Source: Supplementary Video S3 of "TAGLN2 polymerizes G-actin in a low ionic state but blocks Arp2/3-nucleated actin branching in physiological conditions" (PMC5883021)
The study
The authors use purified proteins to ask how TAGLN2 affects actin in low-salt buffer (G-buffer) and in high-salt buffer close to physiological conditions (F-buffer), and then study TAGLN2 in cultured cells and T cells.

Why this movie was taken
It is one of a set of four comparing actin with or without TAGLN2 in low or high salt. This one is actin without TAGLN2 in high-salt buffer. There are no cells: purified non-muscle actin (0.2 µM), labelled with the fluorescent dye Atto488 (shown white on black), is loaded onto a coverslip coated with NEM-myosin II. Brightness reports labelled actin. The paper cites these movies as confocal time-lapse; related stills are described as TIRF. Single panel with a circular field of view; 150 frames, about 10 s apart; the printed clock runs from 0 to about 24 min 50 s. Scale bar 2 µm.

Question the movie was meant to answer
What does actin alone do over time in high-salt buffer, in the number, length, shape and arrangement of any labelled structures?

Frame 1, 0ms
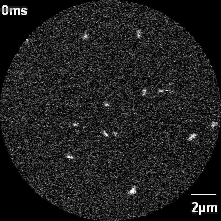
Purified non-muscle actin sits over a coverslip in high-salt buffer, where salt screens the charge repulsion between monomers and lets them assemble. In general, ATP-bound monomers struggle to form the first small nucleus. Once one exists, subunits add mainly at its fast-growing barbed end, while hydrolysis and phosphate release leave older ADP-actin behind. At 0.2 µM, the actin is probably only slightly above the barbed-end critical concentration (about 0.1 µM for well-studied actins) and below that of the pointed end, so few nuclei and slow growth, perhaps a fraction of a micrometre per minute, would be expected. NEM-myosin II on the glass has been inactivated as a motor but still grips filaments, holding them near the surface. With TAGLN2 absent, the movie sets the baseline for what actin does by itself.

At time zero, little actin is assembled at the surface: about a dozen isolated spots and short rods lie scattered over the field, most under 1 µm long, with one faint streak near 1 µm. The rods are probably short filaments pointing in unrelated directions. The compact spots could be filaments too short to resolve, seeds carried over from the stock, or small aggregates; only elongation would distinguish them. Free monomers would diffuse too fast to appear individually, and no network or bundle is present.

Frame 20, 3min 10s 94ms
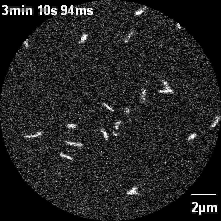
The actin is polymerizing, and most of the gain is in length. Several starting spots have become thin rods, roughly doubling from about 0.5 to 1 µm, so those were filaments or seeds with live ends. The lower-left one lengthened mainly from one end while the other stayed put, as expected if its barbed end is adding subunits. The clearest filaments gained about 0.2 µm per minute, roughly one net subunit per second. That is near, or somewhat above, what barbed-end rate constants measured on NEM-myosin predict for 0.2 µM actin (0.6 per second, from PMC4375888).

Filament number also rises, from about 13 to 20, mostly within the first 100 seconds. The left filament is absent at 30 seconds and present at 40, already about 0.9 µm long, too fast for growth. It then turns and shifts by nearly its own length before settling, so it probably formed in solution and was caught by NEM-myosin. A few compact structures barely lengthened and may be aggregates or filaments with blocked ends. The one V-shaped pair arose when a second filament appeared beside the first, probably a chance contact, since no branching or crosslinking protein was listed.

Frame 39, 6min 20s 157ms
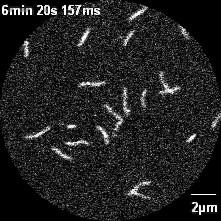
Elongation now dominates, while filament number stays near 20, so nucleation is probably rare and most added actin goes onto existing ends. Many filaments are now 1.5–2.3 µm long, and the lower-left one grew from about 1.1 to 1.9 µm, almost entirely at the same end as before. That rate, about 0.25 µm per minute, shows little slowing, so monomer is not yet noticeably depleted.

The 2 µm filament above the centre appeared complete within 30 seconds, roughly twentyfold too fast for growth, so it was probably captured from solution. The upright central filament also lengthened abruptly early on, perhaps by settling from one tethered end. Two short rods stayed under 1 µm despite free monomer, supporting blocked ends or aggregates.

Filaments meet without bundling: at the right-hand V, one grew past the contact to make a crossing, supporting overlap rather than branching. A central filament's growing end reached its neighbour, creating another apparent bend.

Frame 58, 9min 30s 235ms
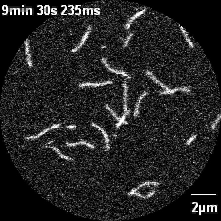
Elongation still dominates, at nearly the same rate. The lower-left filament gains about 0.8 µm at its usual end while the other stays fixed, roughly 0.25 µm per minute, so free monomer is still not noticeably depleted. Filament number stays near 20. The main newcomer, above the upright central filament, appears already over 2 µm long within 10 seconds, again probably captured from solution.

The filaments also reveal how loosely they are held. The steeper arm of the right-hand crossing swings around the contact, and the newcomer bends after landing; thermal motion between sparse NEM-myosin tethers probably explains both. In the bottom pair, the lower filament's growing tip curves toward its partner, making a nearly closed loop without merging into a bundle.

At the central junction, the lower arm moves off a small spot that has sat beside it since the start, so the spot is not a broken piece. The arm then looks shorter and brighter as neighbouring filament ends lie across it, and by 9 min 30 s the diagonal's tip begins to show on the far side; the brightening is probably overlap. The left stubby rod does not grow, which favours a blocked end or an aggregate. The right one has begun to lengthen in the last minute, from about 0.85 to 1.1 µm, so its end was not permanently blocked.

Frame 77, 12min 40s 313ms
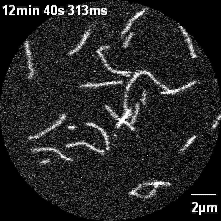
Growing ends now reach one another, so steady polymerization is turning scattered filaments into a loose web of contacts. Most free filaments still gain 0.6–0.9 µm (about 0.2–0.3 µm per minute), so monomer supply is not clearly limiting. The upper-left filament, which had kept pace, now gains only about 0.2 µm; its end probably pauses, as barbed ends on NEM-myosin are known to do at times (PMC4375888). The right-hand stubby rod does the reverse, growing from 1.1 to 1.7 µm after minutes of standing nearly still, while the left one remains short. Number stays near 20; a short newcomer at lower left appears within the last 30 seconds, probably landing from solution.

The upright central filament sways, then at about 11 min 50 s meets the tip of the right-hand crossing's steeper arm to make a smooth arch that lasts through the remaining 50 seconds. This could be end-to-end annealing or overlapping tips. Elsewhere contacts look passive: a lower-left filament touches its neighbour and swings away, and the bottom loop closes without zippering. The filament beside the upright one kinks and ends as two offset pieces, probably broken, though motion could also blur one filament into two.

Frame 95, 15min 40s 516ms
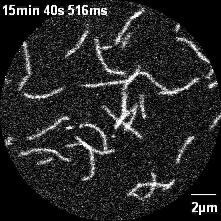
Capture from solution and breakage now add to steady end growth, and overlaps turn the scattered filaments into a more connected web. Two filaments, about 4 µm and 3 µm long, appear whole within 20 seconds: one across the lower-left curved filament, the other below the left upright one. That is far too fast for elongation, so both probably grew in solution and were caught by NEM-myosin. At 15 min 10 s the central upright filament brightens along its length in one 10-second step, probably because another filament lands alongside it. The right-hand rod goes from 1.7 to about 2.5 µm, at the earlier pace.

Growing tips pass contacts rather than stopping. In the bottom loop one filament now projects through its partner, and the upper hook opens into two crossing filaments. A tip also emerges from the arch's crown, favouring overlap there over annealing.

Three filaments break. The two pieces beside the upright filament stay apart, and the outer one grows about 1 µm from its broken end, as expected if the break exposed a fresh barbed end. The bottom loop's right-hand tip separates as a short piece at about 13 min 50 s. At 15 min 40 s the upper-right filament parts near the edge, its longer piece swinging inward and leaving a stub behind. Thermal bending against tethers or light damage could cause this.

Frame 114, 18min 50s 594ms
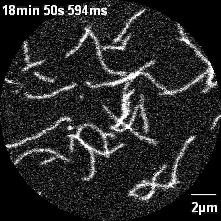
Breakage now works alongside growth, and meeting tips knit the filaments into longer paths. The far-left upright filament swings its free end against its curved neighbour, then breaks twice at about 17 min, leaving three pieces by 17 min 10 s. Their lengths sum to roughly 4 µm, matching the intact filament, so this is fragmentation rather than depolymerization, probably from thermal bending against NEM-myosin tethers or light damage to the dye-labelled actin. The upper-right filament's two pieces come back together within 30 seconds, but the junction keeps a kink and a projecting tip, so the broken ends probably overlap rather than having healed.

Elsewhere, the rising lower-left filament becomes continuous with one extending from the edge, and the right-hand rod joins the upturned piece that had broken from the bottom loop. Both joined lengths jump faster than steady growth allows, suggesting end-to-end annealing, though overlapping tips would look similar. The loop's own tip grows on past the rod, so that contact is a crossing.

The tip beyond the arch's crown lengthens by over 1 µm. It appeared before the horizontal filament reached the crown, so it probably belongs to the upright filament, and the horizontal one later swings onto the same line. The upright filament thickens a second time at 16 min and shows offset tips, probably a further filament landing alongside rather than widespread bundling.

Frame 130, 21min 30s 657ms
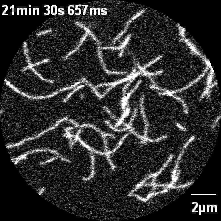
Elongation continues, and crossings now join most of the filaments into one loose, passive web. At the upper-left V, one tip grows steadily past the contact by about 1.2 µm, and the lower-right horizontal tip adds nearly 1 µm (both roughly 0.4 µm per minute), so monomer is still available. The rising left filament's inner tip, which had stood still for about four minutes, also starts to extend again, so individual ends pause and recover while assembly goes on around them.

Filaments also arrive from solution: two free rods about 1 µm long appear in the last minute, a filament of nearly 2 µm lands beside the curved one at left, and about 1.5 µm of filament appears at the right-hand crossing within 30 seconds, too fast for growth. The upper and lower far-left fragments line up again as the upper one lengthens, with the middle fragment lying across them, and the curved filament joins the one from the edge, by annealing or overlap.

The contacts remain flexible. The horizontal filament splits into two strands at its left end, so its brightness came from filaments lying side by side that can separate, and the bottom loop opens into a more angular, triangular arrangement.

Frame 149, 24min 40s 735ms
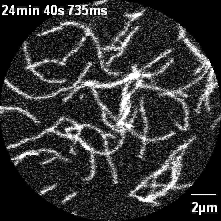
Actin is still polymerizing near the end of the movie, and longer filaments plus new captures make the web denser. The tail below the lower-left ring, the branch curving down from the right-hand crossing and the far-left middle fragment each gain about 1.2 µm or more in just over three minutes (roughly 0.4 µm per minute), so assembly has not reached a plateau. A curved filament over 3 µm long appears at the left edge within 20 seconds and then swings its free end, far too fast for growth, so it was probably caught by NEM-myosin.

Gaps between ends also close. A strand descending from the left end of the central horizontal filament becomes continuous with the diagonal below within 30 seconds, and the upper-left V's tip swings to meet the free rod; both could be annealing or overlap.

The horizontal filament's split strands rejoin within about 10 seconds and stay together for three minutes. Lasting side-by-side association, perhaps through shared myosin tethers, therefore remains possible there. Near its left end, the curved filament and the one that landed beside it swing into contact and make an X, so the longer arm there reflects motion as well as growth.

Without an added crosslinker, actin makes a mostly open, irregular web, with thicker strands only where filaments overlap.

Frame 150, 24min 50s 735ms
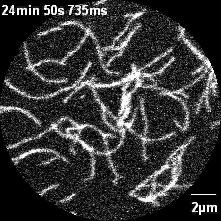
The web holds its arrangement through the last 10 seconds, while its filaments flex between their attachments. Steady growth would add less than 0.1 µm in this time, too little to separate from tip motion, so this interval cannot show whether assembly has stopped. The lower tip of the upright filament right of centre swings sideways by about half a micrometre, and the bright knot at the left end of the central horizontal filament disperses. Both fit thermal movement of loosely tethered actin and passive overlap. The upper-left V's tip and its neighbouring rod still form one continuous path, consistent with annealing but not proof of it.

Over the movie, actin alone went from scattered spots and short rods to long, curved filaments crossing in an irregular web, with thick strands only locally.

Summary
Purified actin assembles by subunit addition at filament ends, while NEM-myosin holds the filaments loosely at the glass. At time zero, about a dozen spots and short rods, mostly under 1 µm, were present. By 3 min 10 s many were elongating, and filament number had risen to about 20. By 6 min 20 s many filaments measured 1.5–2.3 µm. The clearest one grew mainly from one end at about 0.25 µm per minute, as expected for a barbed end, though faster than the roughly 0.1 µm per minute predicted from rate constants measured on NEM-myosin at 0.2 µM actin (PMC4375888). Individual ends sometimes paused while their neighbours grew.

Some filaments, including two 3–4 µm long by 15 min 20 s, appeared whole within 20 seconds, so capture from solution probably supplemented growth. From about 12 min, tips met and crossed, and several filaments broke between about 12 min 40 s and 17 min 10 s. By 24 min 50 s, actin formed an irregular web of curved filaments. Total visible filament length rose from about 6 µm to 47 µm at 9 min 30 s, 84 µm at 15 min 40 s and at least 165 µm at the end, faster in the second half than in the first, so no plateau was reached.

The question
In high salt, actin alone becomes more abundant at the surface, and its filaments grow longer and more curved. The frames at 0 and 6 min 20 s show scattered spots and rods becoming separate filaments; those at 15 min 40 s, 21 min 30 s and 24 min 50 s show crossings becoming a mostly open web with local thick strands. The movie answers the question clearly for length, shape and arrangement, but only partly for number, because late overlaps prevent reliable counting and hide filament ends. It shows one field of surface-held actin, so it cannot separate nucleation from capture throughout. The need for salt rests on the companion low-salt movie, where the same actin shows a single short structure, from about 14 min. With TAGLN2 in high salt, one companion field holds more filaments early (about 31 µm in total at 3 min 10 s, against 17 µm here); one field each cannot establish a difference.

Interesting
1. The right-hand short rod stayed near 0.7–0.9 µm until about 9 min, then grew at about 0.25 µm per minute; the rising left filament's tip stopped for about four minutes and resumed. Barbed ends on NEM-myosin are known to pause occasionally (PMC4375888), but a temporary block is also possible. Good confidence in the delays, low in the cause. Testable by faster imaging of many filaments, with fresh monomer and varied dye labelling and light dose.

2. At least four filaments broke, and one piece then grew from its broken end, as a new barbed end would. In other work on NEM-myosin and most other tethers, fewer than one filament in 200 broke (PMC4375888), so breakage here looks unusually common. Light damage or uneven tethering could be the reason. Some pieces later formed continuous paths, by annealing or overlap. Good confidence in breakage, low in annealing. Two-colour preformed filaments would reveal annealing; varying light dose and myosin density would test the causes of breakage.

3. Thick strands persisted without an added crosslinker, notably along the central upright filament, which brightened in two abrupt steps at 15 min 10 s and 16 min, as if one more filament landed alongside each time. Shared myosin tethers could align filaments, or salt could promote weak association. Good confidence in co-alignment, low in the cause. Testable by varying myosin density, substituting another tether and changing salt.

